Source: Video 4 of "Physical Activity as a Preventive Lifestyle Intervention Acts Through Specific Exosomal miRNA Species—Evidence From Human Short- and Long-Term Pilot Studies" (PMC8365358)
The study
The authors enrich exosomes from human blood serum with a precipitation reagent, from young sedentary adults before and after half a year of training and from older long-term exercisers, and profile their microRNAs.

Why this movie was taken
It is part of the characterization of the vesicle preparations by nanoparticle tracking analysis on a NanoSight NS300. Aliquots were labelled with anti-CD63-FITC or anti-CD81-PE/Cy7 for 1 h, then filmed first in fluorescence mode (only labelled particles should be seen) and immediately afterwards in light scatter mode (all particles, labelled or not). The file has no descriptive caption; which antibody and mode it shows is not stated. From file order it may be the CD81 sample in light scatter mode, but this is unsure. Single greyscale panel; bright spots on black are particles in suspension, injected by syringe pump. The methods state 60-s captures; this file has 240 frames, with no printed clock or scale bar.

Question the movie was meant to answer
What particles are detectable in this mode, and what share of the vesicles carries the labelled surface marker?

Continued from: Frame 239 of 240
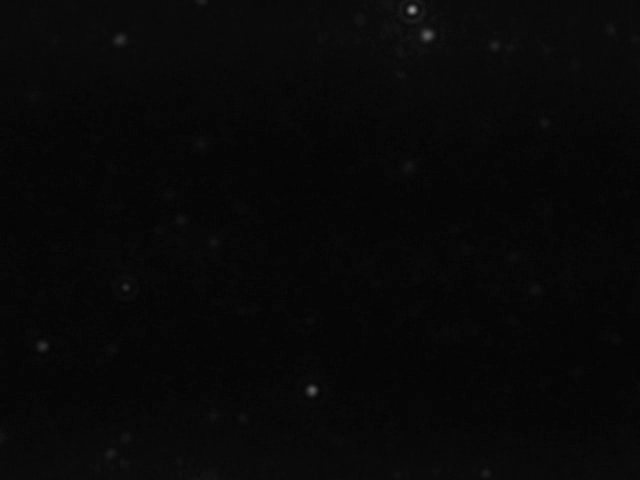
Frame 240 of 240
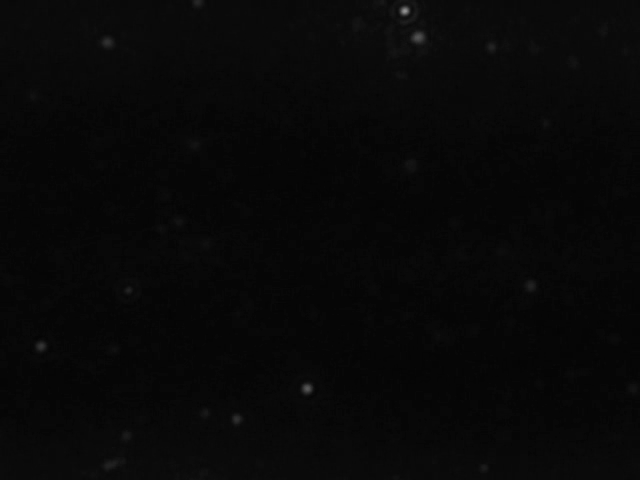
Pump drift and random collisions are still moving the particles together as the movie ends. The fairly bright particle below the centre, which last stepped slightly upstream, now goes downstream, as Brownian steps around a steady drift would produce. The giant's former companion, now faint and ringed further downstream, steps slightly upstream instead, and a hazy particle above the middle makes almost no progress.

The ringed particle at the top resumes drifting nearly as fast as its bright neighbour. Their gap again barely changes and their axis hardly turns, as shared flow would give; with their larger gap changes just before, a tether is not needed.

At the lower margin an elongated spot forms where two particles were separate one frame earlier. They probably overlap in projection rather than fuse, though tracking could count them as one. Two particles elsewhere brighten, and one appears near the upstream edge.

The movie therefore shows a mixed, changing population, most consistent with scatter mode; it cannot by itself give the CD63- or CD81-positive share.

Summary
Cells release exosomes into blood when multivesicular bodies fuse with the plasma membrane. Precipitating them from serum can also bring down lipoproteins and protein aggregates, so these particles are a mixture. The pump carries them past the laser while solvent collisions add Brownian steps, from which particle tracking estimates size. The file has no clock, so times are frame numbers.

At frame 1, roughly two dozen particles span a wide brightness range. By frame 31 they share a downstream drift, one bright particle flickers from frame to frame, and another fades slowly, to return by frame 56. A giant enters near frame 40, probably an irregular aggregate. The bright side of its fringed halo is unrelated from one frame to the next (frames 60–175), as fast tumbling would give. It nearly loses its light at frame 176 and again at 193–195, recovers each time, and leaves near frame 210. Its companion stays in view to the end and falls far behind, so they were never joined. The giant drifts about a quarter faster than the average particle, and drift differs between particles by more than random steps explain, so the flow is probably sheared with depth. The giant and the older bright particle diffuse roughly half as fast as the rest, which suggests only about twice the hydrodynamic diameter. The suspension is dilute, mixed and constantly renewed, with no clear binding or fusion.

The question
Partly. The movie shows which particles are detectable: bright, ringed, intermediate and barely visible ones (frames 1, 97, 176 and 240), plus one giant whose haze could hide faint neighbours (frames 97 and 137). Fringes, shifting halos and repeated recovery of brightness favour light scatter, but the mode is not confirmed. The other supplied movies do not settle it: two are the same recording, and all show similar fringed halos, so none is a clear fluorescence counterpart.

The marker-positive share is not answered. In scatter mode, labelled and unlabelled particles look alike, and even a fluorescence movie would need its matched scatter count. Scatter mode also cannot tell vesicles from protein aggregates and other contaminants (PMC11477862). Calibrated sizes and concentrations need the frame rate, pixel scale, dilution and detection threshold.

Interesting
1. The giant may be a serum aggregate that traps vesicles, lipoproteins or microRNA-bearing protein. I am fairly confident it is irregular and turning, but its composition is a guess. In other work a precipitation kit carried a small share of free microRNA down from serum, while ultracentrifugation carried hardly any (PMC7457927). Compare precipitation with size-exclusion chromatography, include antibody-only and reagent-only controls, image by cryo-electron microscopy, and measure microRNA after protease plus RNase, with and without detergent.

2. Flicker may sort particles by shape. About three-quarters of the 44 brighter particles that could be followed change brightness only modestly between frames, or drift slowly as depth would cause; a minority, including the older bright one (frames 1–106), jump from frame to frame. Those are probably irregular, with moderate confidence. Stop the flow, use spherical beads as controls, and compare with depolarized scattering.

3. Faint and intermediate particles take Brownian steps of nearly the same size although their brightness differs about tenfold. Depth in the beam may cause this, or particles of similar width may differ in composition, as dense aggregates and watery vesicles would. Confidence is low without calibration. Measure scattering and diffusion together on each particle, as interferometric tracking does to obtain size and refractive index (PMC9119850), before and after removing lipoproteins.

